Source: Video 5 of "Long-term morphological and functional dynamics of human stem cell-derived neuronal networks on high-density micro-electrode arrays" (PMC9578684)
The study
The authors induce neurons from human induced pluripotent stem cells (iNGN line, doxycycline-driven neurogenin-1 and -2), grow them for months on micro-electrode arrays (MEAs), and follow network morphology and electrical activity.

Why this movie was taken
It is a comparison with the high-density arrays used in the main study, made from previously published data (Schmieder et al., 2022). The culture is on a standard MEA with 64 electrodes. The iNGN cells express Channelrhodopsin-2 tagged with YFP (presumably the yellow signal). The dark dots and lines are not labelled; they are presumably the array's electrodes and leads. Each image is stitched from 20 images covering the whole sensor area (1.4 mm2). Single panel; the printed label gives days post induction (dpi), 34 in the first frame. The last usable frame also reads 34, so the movie may loop. The interval between images is not stated, and many frames are repeats. No scale bar is visible.

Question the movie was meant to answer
How, if at all, does the layout of the network on the array change with culture age?

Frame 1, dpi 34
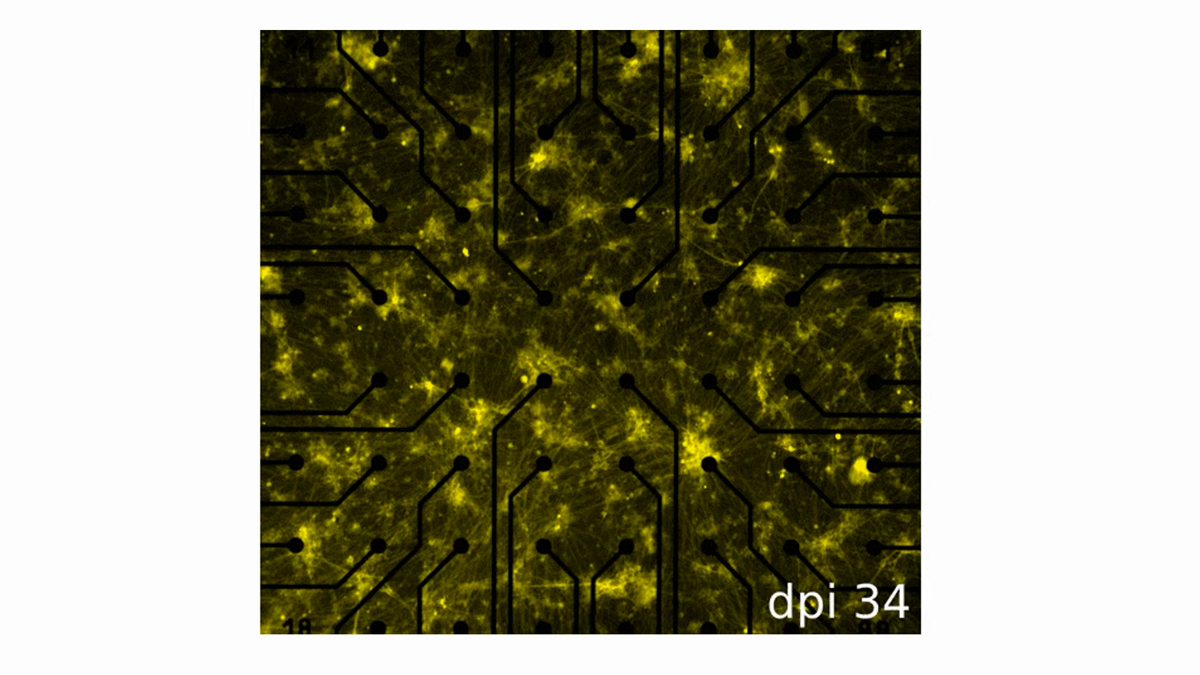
These human neurons were made by forcing iPSCs to express neurogenin-1 and -2. In the protocol behind this culture, such cells are postmitotic by about dpi 4, are reseeded onto the array at dpi 5, and share medium with rat astrocytes held apart on a facing coverslip (PMC9008225). Any later change in layout should therefore come from cell movement, neurite growth, retraction or death rather than division or glial crowding. Channelrhodopsin-2–YFP sits in the plasma membrane, so its signal reports membrane density and expression level: brightest where somata and dendrites pile up, faint along single axons. Adhesion to the coated surface competes with cell–cell adhesion and tension in neurite bundles, which can pull somata into clumps. The movie asks whether that balance shifts with age, which matters because an electrode detects spikes only from cells close to it.

At dpi 34 the network is spread across the whole array but already uneven. Neurons are gathered in many small, irregular patches, with a fine mesh of neurites filling the space between them. Around a large patch toward the lower right of the array's centre, neurites radiate outward like spokes, suggesting a dense group of cell bodies sending out processes. Only a few compact, rounded bodies stand out, possibly tight aggregates or dying cells. Patches lie both beside and between electrodes, with no strong preference, and few thick bundles link them.

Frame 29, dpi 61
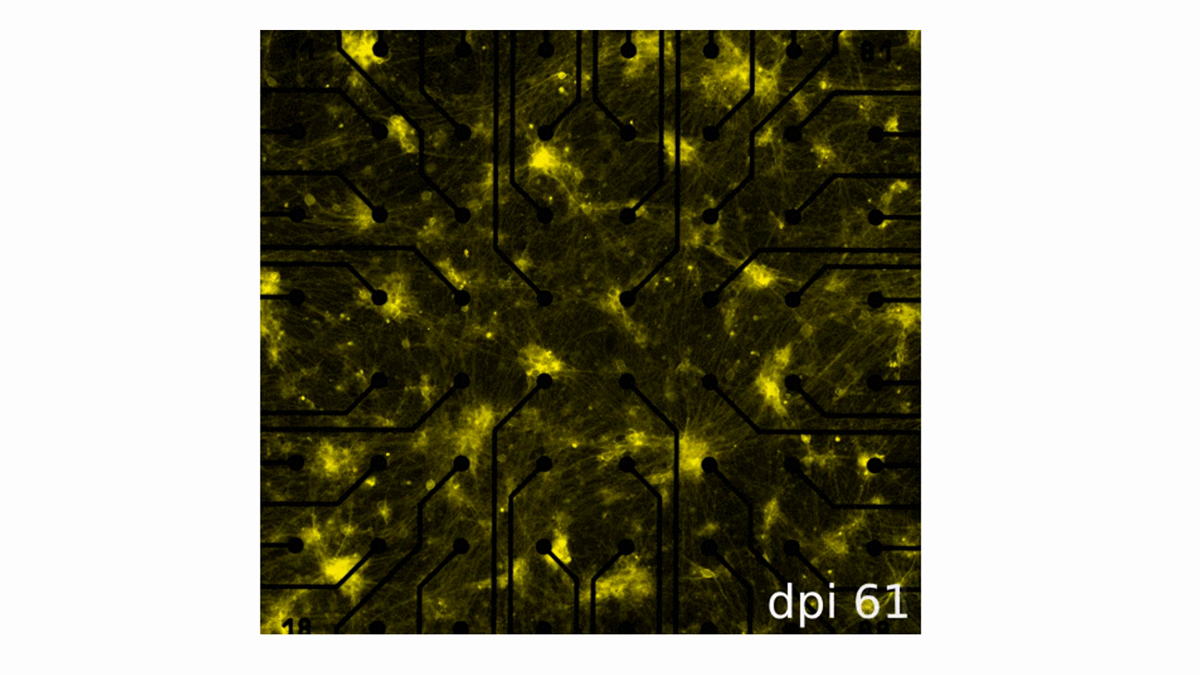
The neurons are pulling together locally: the scatter of small patches has become fewer, denser clusters separated by sparser ground. Part of this happened by dpi 43, when the patch beside a central electrode had tightened and a compact cluster had formed at an electrode near the array's lower edge. By dpi 61, two lower-left patches, joined by a curved bridge at dpi 43, have largely given way to one dense cluster. Many other patches condensed close to where they were. Even the spoked one drew in and slid only about 20 µm toward the neighbouring lead, a tenth of the 200 µm electrode spacing, so somata probably moved short distances.

Fine neurites still cross the gaps, so the network stays connected as its somata regroup. Tension in these neurites and cell–cell adhesion, winning over grip on the substrate, would explain this. In rat hippocampal cultures, straight neurite bundles form between clusters of somata and are thought to drag them together (PMC3222678). Death of isolated neurons or loss of Channelrhodopsin-2–YFP could also empty the gaps, but neither alone easily explains the bridging patches. Some of the darkening may come from contrast set separately for each image. Some electrodes now sit beside clusters and others in sparse ground, probably making their sampling of somata more uneven.

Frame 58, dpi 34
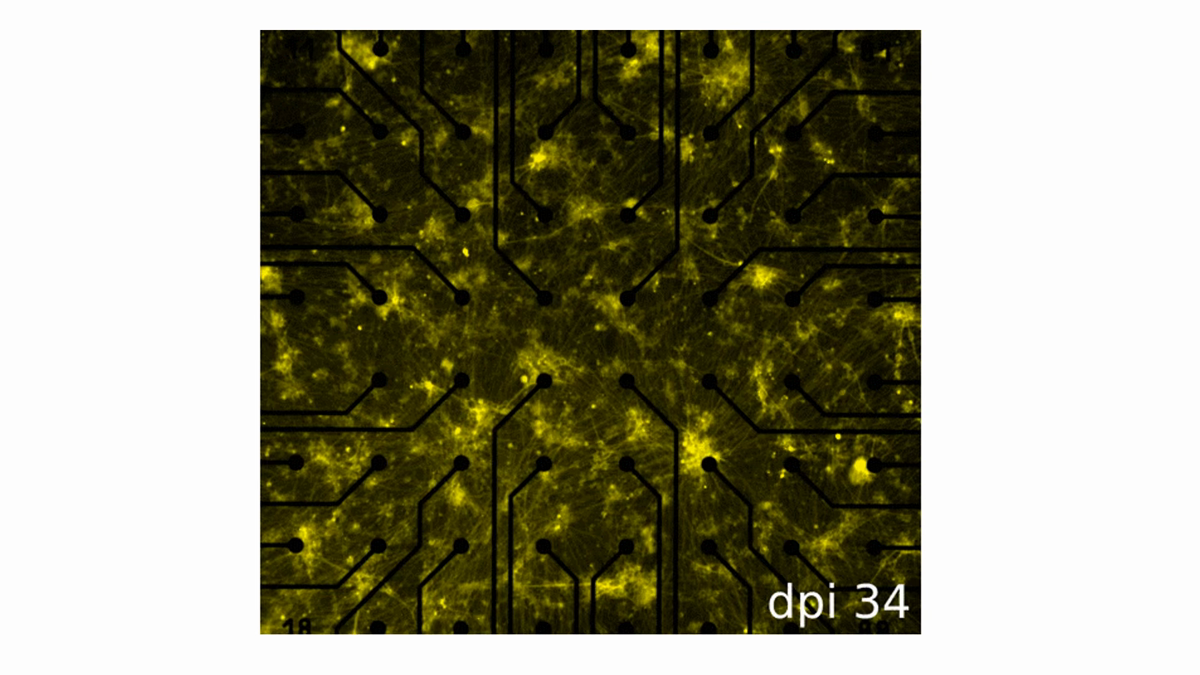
The network has largely settled: the layouts at dpi 61 and 72 are almost the same (spatial correlation 0.96, against 0.71 between dpi 34 and 61), so most rearrangement came in the preceding four weeks. The spoked cluster still radiates neurites. The clear exception is at the array's left edge, where a dense cluster about 60 µm tall, cut off by the image border, appears between dpi 61 and 72 on ground that had been nearly empty. Somata probably moved in from the network beyond the imaged area, because that much membrane is unlikely to come from the few cells seen there before.

Elsewhere a few stragglers may still be joining clusters near the lower edge. Probably, once somata are packed, adhesion within clusters balances the pull of neurites anchored between them, leaving few free cells to recruit. The step to dpi 80 brings no new reorganisation.

The return to dpi 34 is the movie looping; the neurons have not dispersed. It does show that many later clusters, including the spoked one, grew from patches already present at dpi 34: the dpi 34 pattern still correlates at 0.65 with that of dpi 80. Early local cell density therefore probably helps decide which electrodes end up beside somata.

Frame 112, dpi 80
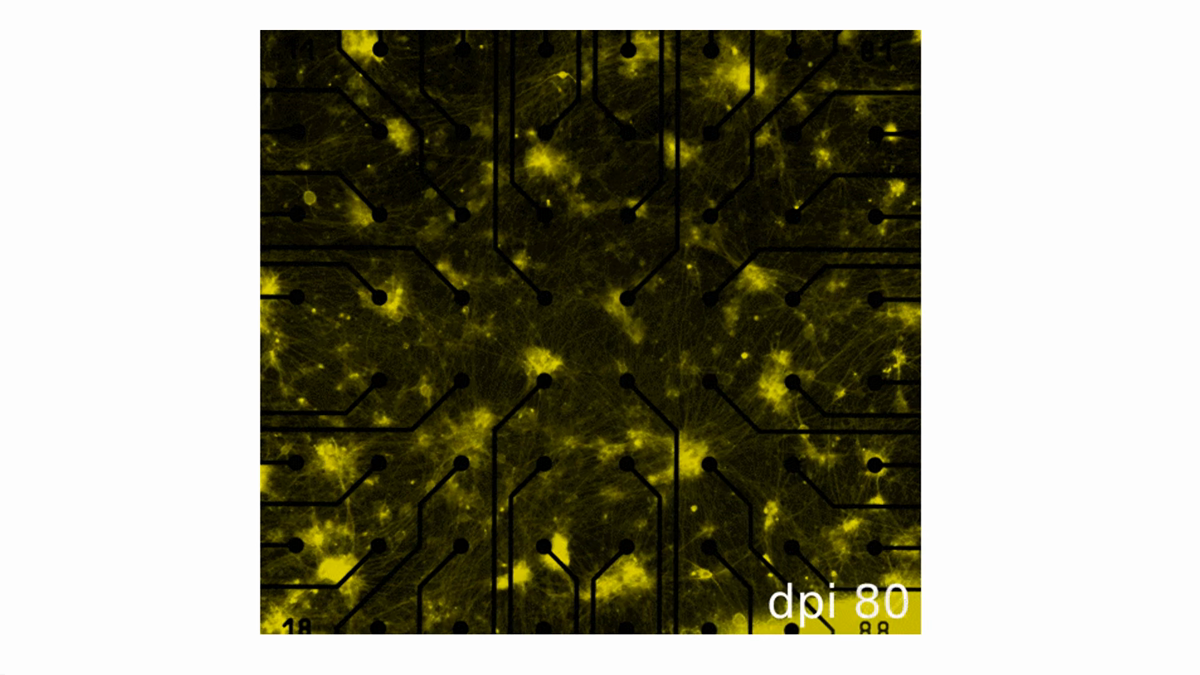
The second pass shows the neurons going from a spread-out sheet to discrete clusters mainly by dpi 61, then largely holding that pattern through dpi 80. To the upper right of the spoked cluster, a loose arc of patches seen at dpi 34 and 43 has gathered into one dense, elongated cluster beside an electrode by dpi 61. Across the lead from the spoked cluster, a rounded patch has turned into streams of signal by dpi 61, its centre some 30 µm lower and level with the cluster, as if the two were being drawn into line.

The compact body beside a right-hand electrode at dpi 34 later gives way to a cluster around that electrode with short radiating processes. The centre of its visible signal lies about 37 µm from the electrode's centre at dpi 34 and about 11 µm at dpi 80. This suggests a living aggregate pulled a short way onto the electrode, whose opaque metal would hide most of it, rather than a dying cell as I allowed earlier.

At dpi 80, fine neurites still span the darker gaps, so probably cluster adhesion and neurite tension remain near balance. The bright lower-right corner ends along a straight edge, indicating a tile artefact, not new growth.

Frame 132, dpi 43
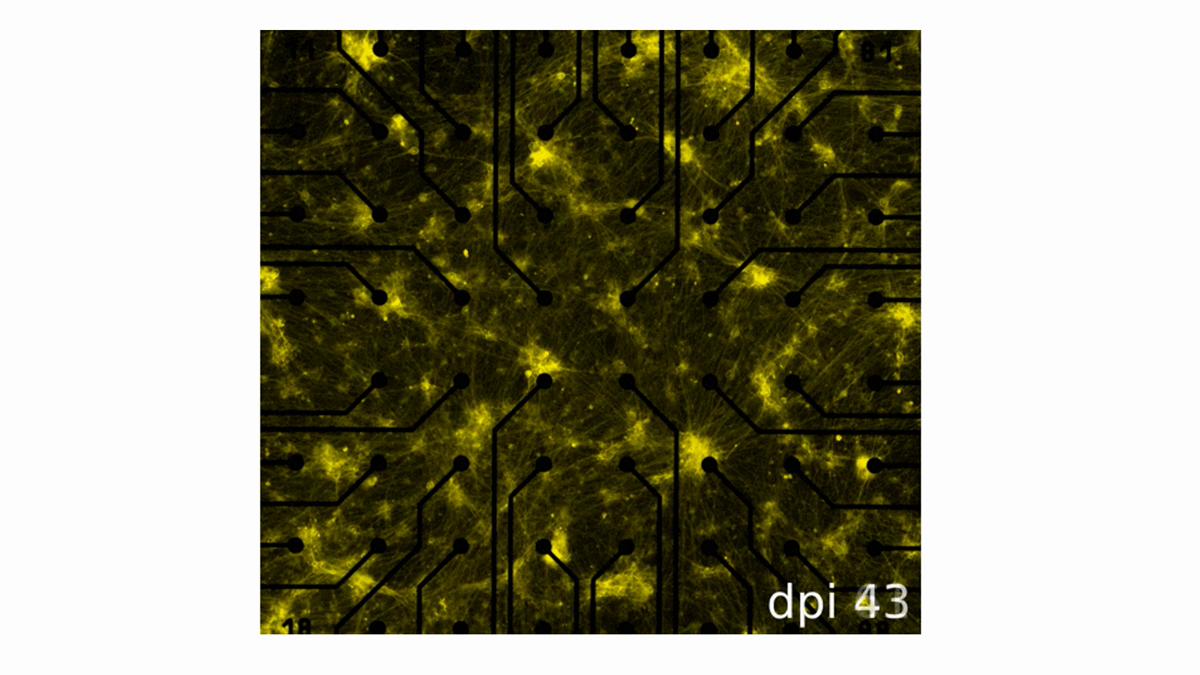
The third pass isolates the early step: between dpi 34 and 43 the neurons mainly tighten within existing patches, and also start a few new clusters. The central cluster beside its electrode compacts, a dense cluster emerges at a lower central electrode, and the arc beside the spoked cluster becomes better defined without yet collapsing. Neurites stand out more clearly between patches, probably because somata have left the gaps or neurites have straightened under tension; growth or contrast could contribute. Condensation is not uniform, since a patch near the lower-right electrodes looks more diffuse at dpi 43. This step is substantial: the layout changes as much in these nine days as in the eighteen that follow (spatial correlation 0.86 across each). The movie dissolves between recordings, so apparent smooth motion says nothing about speed within those nine days.

The compact body at the right-hand electrode persists, pressed closer to the metal and with less of it showing, so the radiating cluster there formed later.

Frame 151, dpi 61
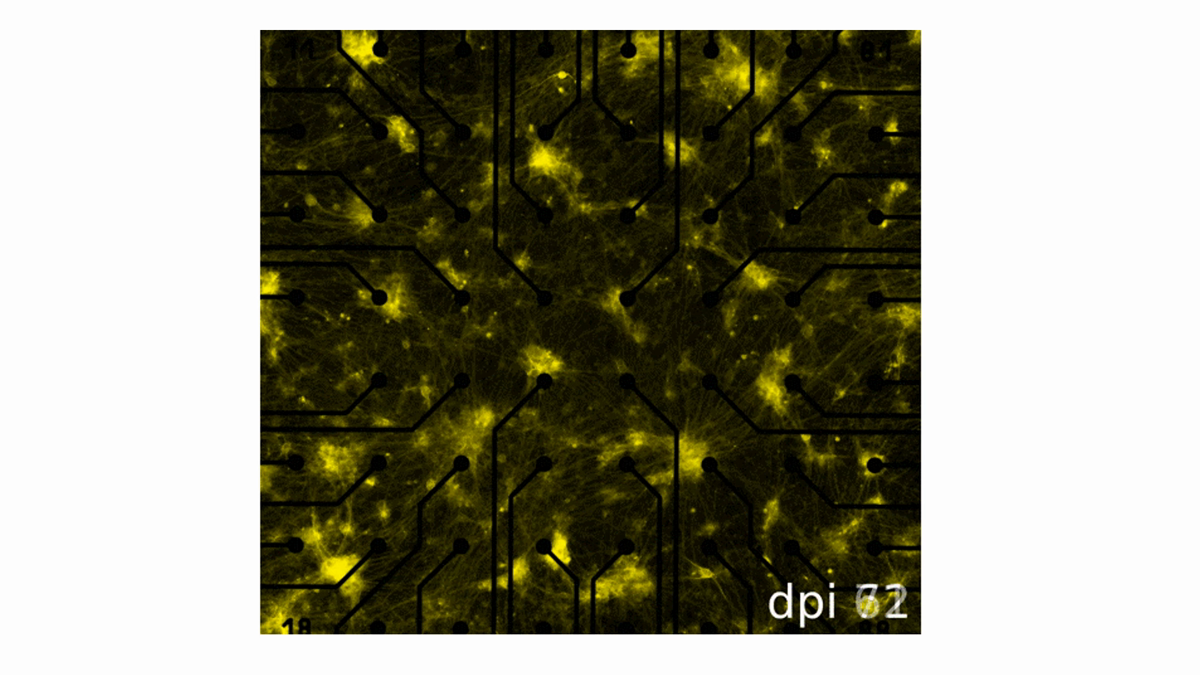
Between dpi 43 and 61 the neurons merge neighbouring patches, the next step after tightening within them. The clearest case is at lower left, where two patches and their curved bridge give way to one dense cluster. Small satellite groups above it are joined to it by thin, straight processes. Straight processes would fit neurites under tension, probably reeling somata toward the larger mass while cell–cell adhesion keeps them there. The arc beside the spoked cluster also gathers, though it stays as elongated as it was at dpi 34.

Merging is local, since the central cluster barely shifts, perhaps because its neighbours are too far away or pull evenly from several sides. The spoked cluster moves a little: it loses signal on its electrode side, its bright area shrinks by about a fifth, and its centre slides some 16 µm toward the lead beyond which streams of signal converge on it. Somata drawn along those streams would explain this, though loss of cells or of Channelrhodopsin-2–YFP on one side would look similar.

The compact body at the right-hand electrode is reduced to a crescent on the metal's near rim, with thinner signal starting around the rest, an intermediate step toward a radiating cluster. The current image already blends in dpi 72.

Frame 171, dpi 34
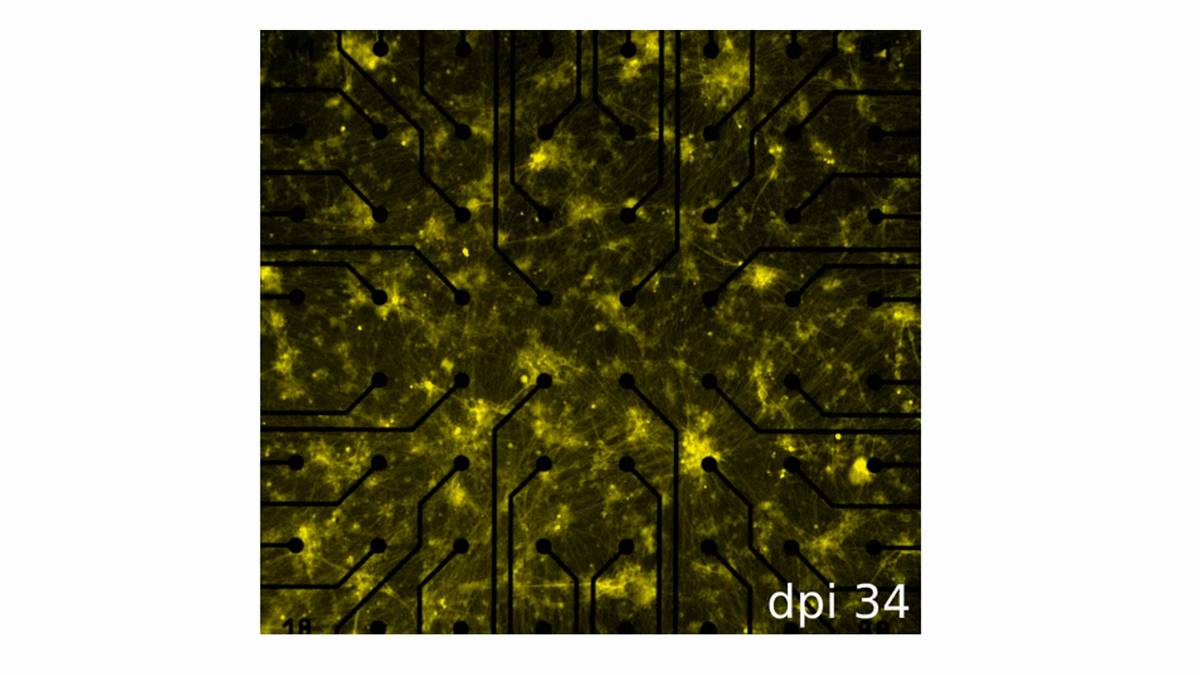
The neurons hold the clustered layout from dpi 61 through 72 to 80, so local fusion inside the array has nearly stopped. The arc beside the spoked cluster shows this best: elongated from the start, it stays so to dpi 80 instead of rounding up. Straight neurites still fan out from it and from the spoked cluster; these probably act as guy-lines, resisting further merging. Around the right-hand electrode, the crescent of signal left at dpi 61 becomes a complete ring with radiating processes by dpi 72 and persists, which fits a stable, living cluster centred on the metal.

The return to dpi 34 is another loop, not dispersal, but the contrast is informative. At dpi 34 patches are granular, with small bodies still distinguishable. By dpi 72 some clusters, such as the one below and to the left of the central cluster, have become smooth, while the central cluster itself keeps its grain. Somata have probably piled into several layers in the smooth ones, blurring in one focal plane. By dpi 80 clusters and neurites alike look softer, so focus accounts for part of that further change. Stacking would lift some neurons away from the electrodes, so being inside a nearby cluster need not mean being well recorded.

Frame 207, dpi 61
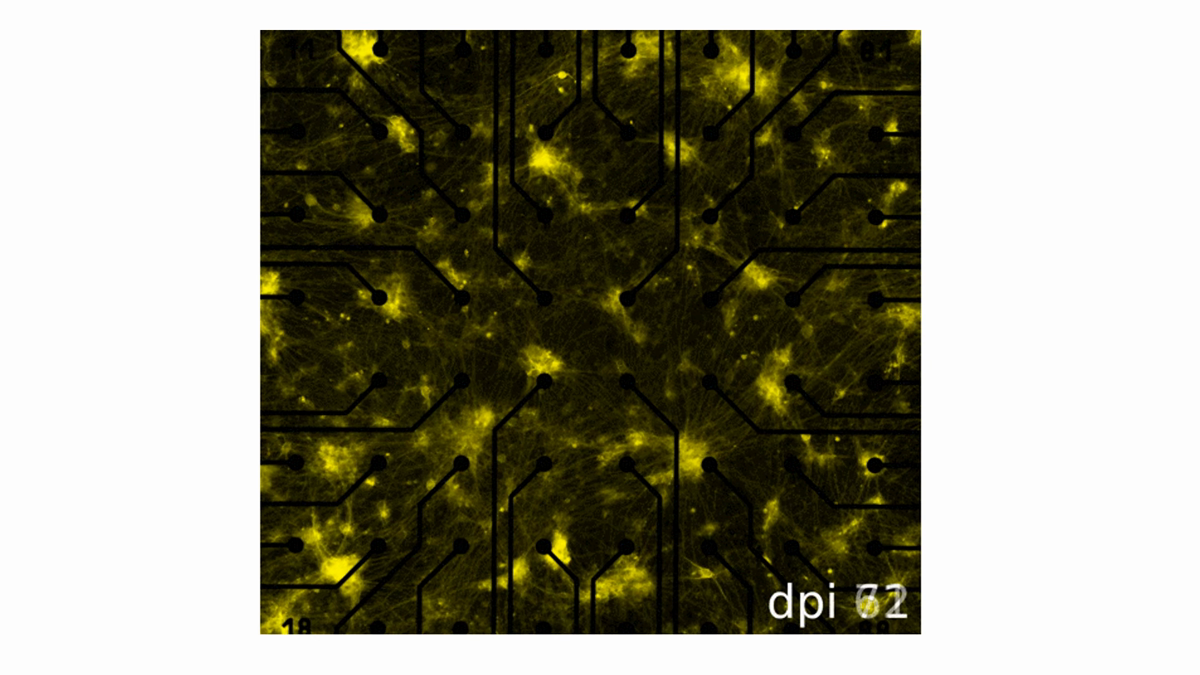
The neurons show how they merge most clearly at lower left. The dense cluster seen by dpi 61 lies about midway between the two patches of dpi 43, along their former curved bridge, judged against the fixed electrodes; the patches were about 150 µm apart, so each group would have moved roughly 60–90 µm. A midpoint fits two groups of somata drawing each other in through shared neurites; death or dimming of one patch should instead have left the survivor in place. A small remnant stays at the upper site, still tethered.

Elsewhere, a patch near the left edge, prominent at dpi 43, loses brightness by dpi 61 while its centre shifts nearly 30 µm toward the array's border. Some of its cells have probably been drawn toward neighbours outside the imaged area, rather than simply dying. A small patch below a lower-left electrode fades where it is; its cells may have joined larger clusters, died or lost Channelrhodopsin-2–YFP.

Neurons also collect at new sites. The cluster at the lower central electrode arose where dpi 34 showed only faint, scattered signal, and a second one beside it becomes distinct only around dpi 61. Early density is therefore a good guide to the later layout, but not the only one.

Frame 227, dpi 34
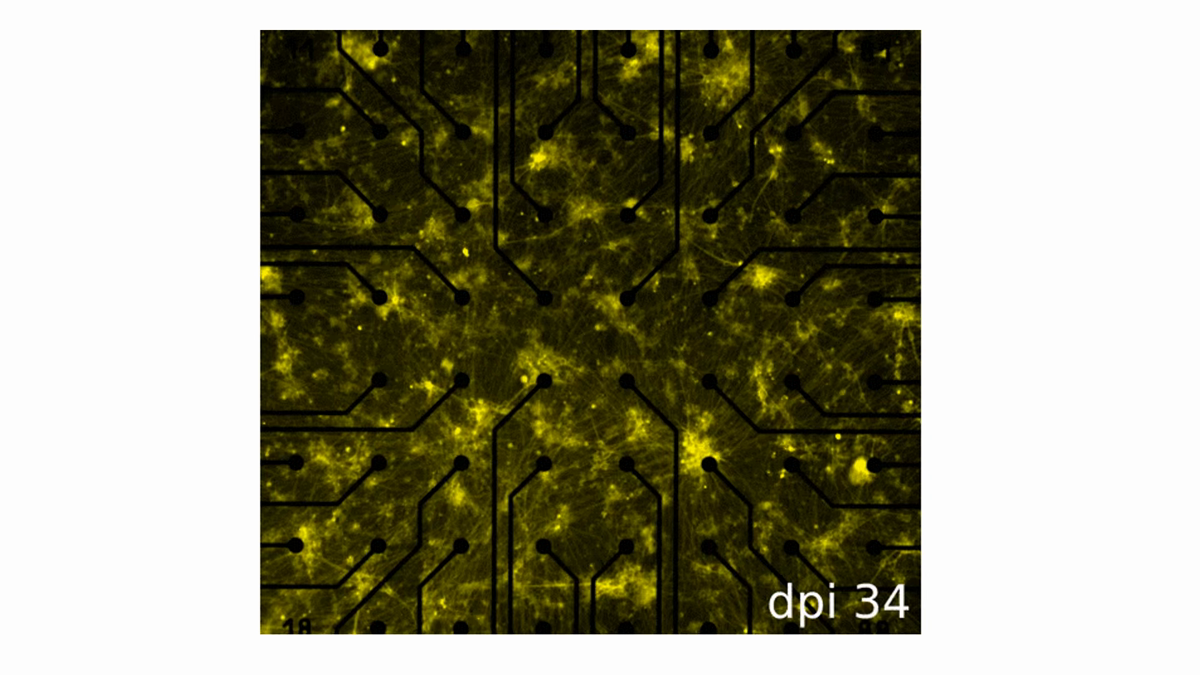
The neurons again hold their clustered layout from dpi 61–72 into dpi 80, with little further merging. Even small structures stay put: a small group near the lower electrodes, strung between straight processes, brightens by dpi 72 but neither joins the large cluster beside it nor comes loose. Probably these tethers pull about equally from opposite sides, so what stops merging is balanced tension rather than a lack of neighbours.

The return to dpi 34 is the loop. The contrast suggests the neurites reorganised along with the somata: at dpi 34 they form a fine, weakly ordered mesh around the arc of patches, whereas by dpi 61–80 long fibres sweep from that cluster toward the array's edge, with their alignment nearly doubled. Neurites probably straightened and bundled as somata gathered, though clearing of cells from the gaps could also simply expose them. The clusters thus remain physically linked, but the movie cannot show whether those links carry functional synapses.

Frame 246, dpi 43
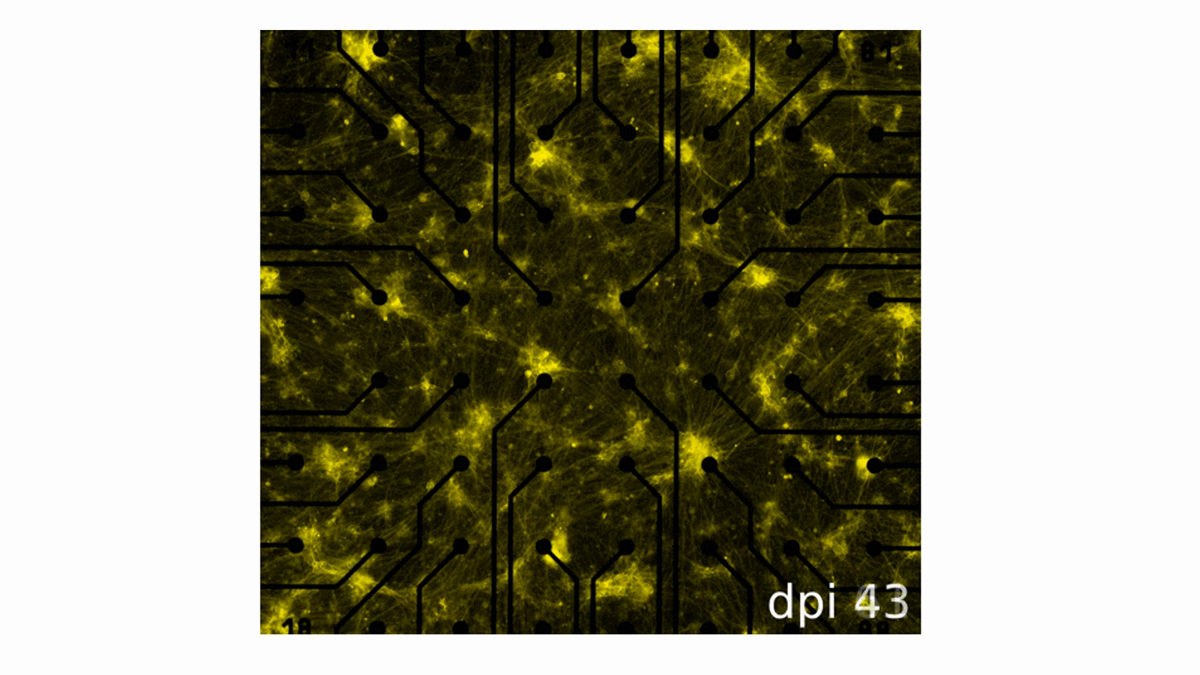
The neurons are already bundling and aligning their neurites between dpi 34 and 43, while their somata are still mostly condensing within local patches. Right of centre, the cluster above the arc stays in place, but the one conspicuous curved process reaching it at dpi 34 becomes a fan of several fibres by dpi 43. Beside the arc, long parallel fibres also stand out more clearly, most strongly toward the array's edge. Neurites probably adhere to one another and straighten under tension, although new growth or clearing of the background could contribute. Alignment therefore starts before the dpi 61 layout is reached.

Patches fare differently. One beside an upper vertical lead becomes a dense cluster with a long process, whereas a smaller one to its right loses its bright core and curved process. Its cells may have moved, died or lost Channelrhodopsin-2–YFP. At the right edge, a patch brightens and tightens while the beaded column of signal hanging from it persists. The patch has therefore not yet drawn that column in, and its added signal probably comes from cells nearer by.

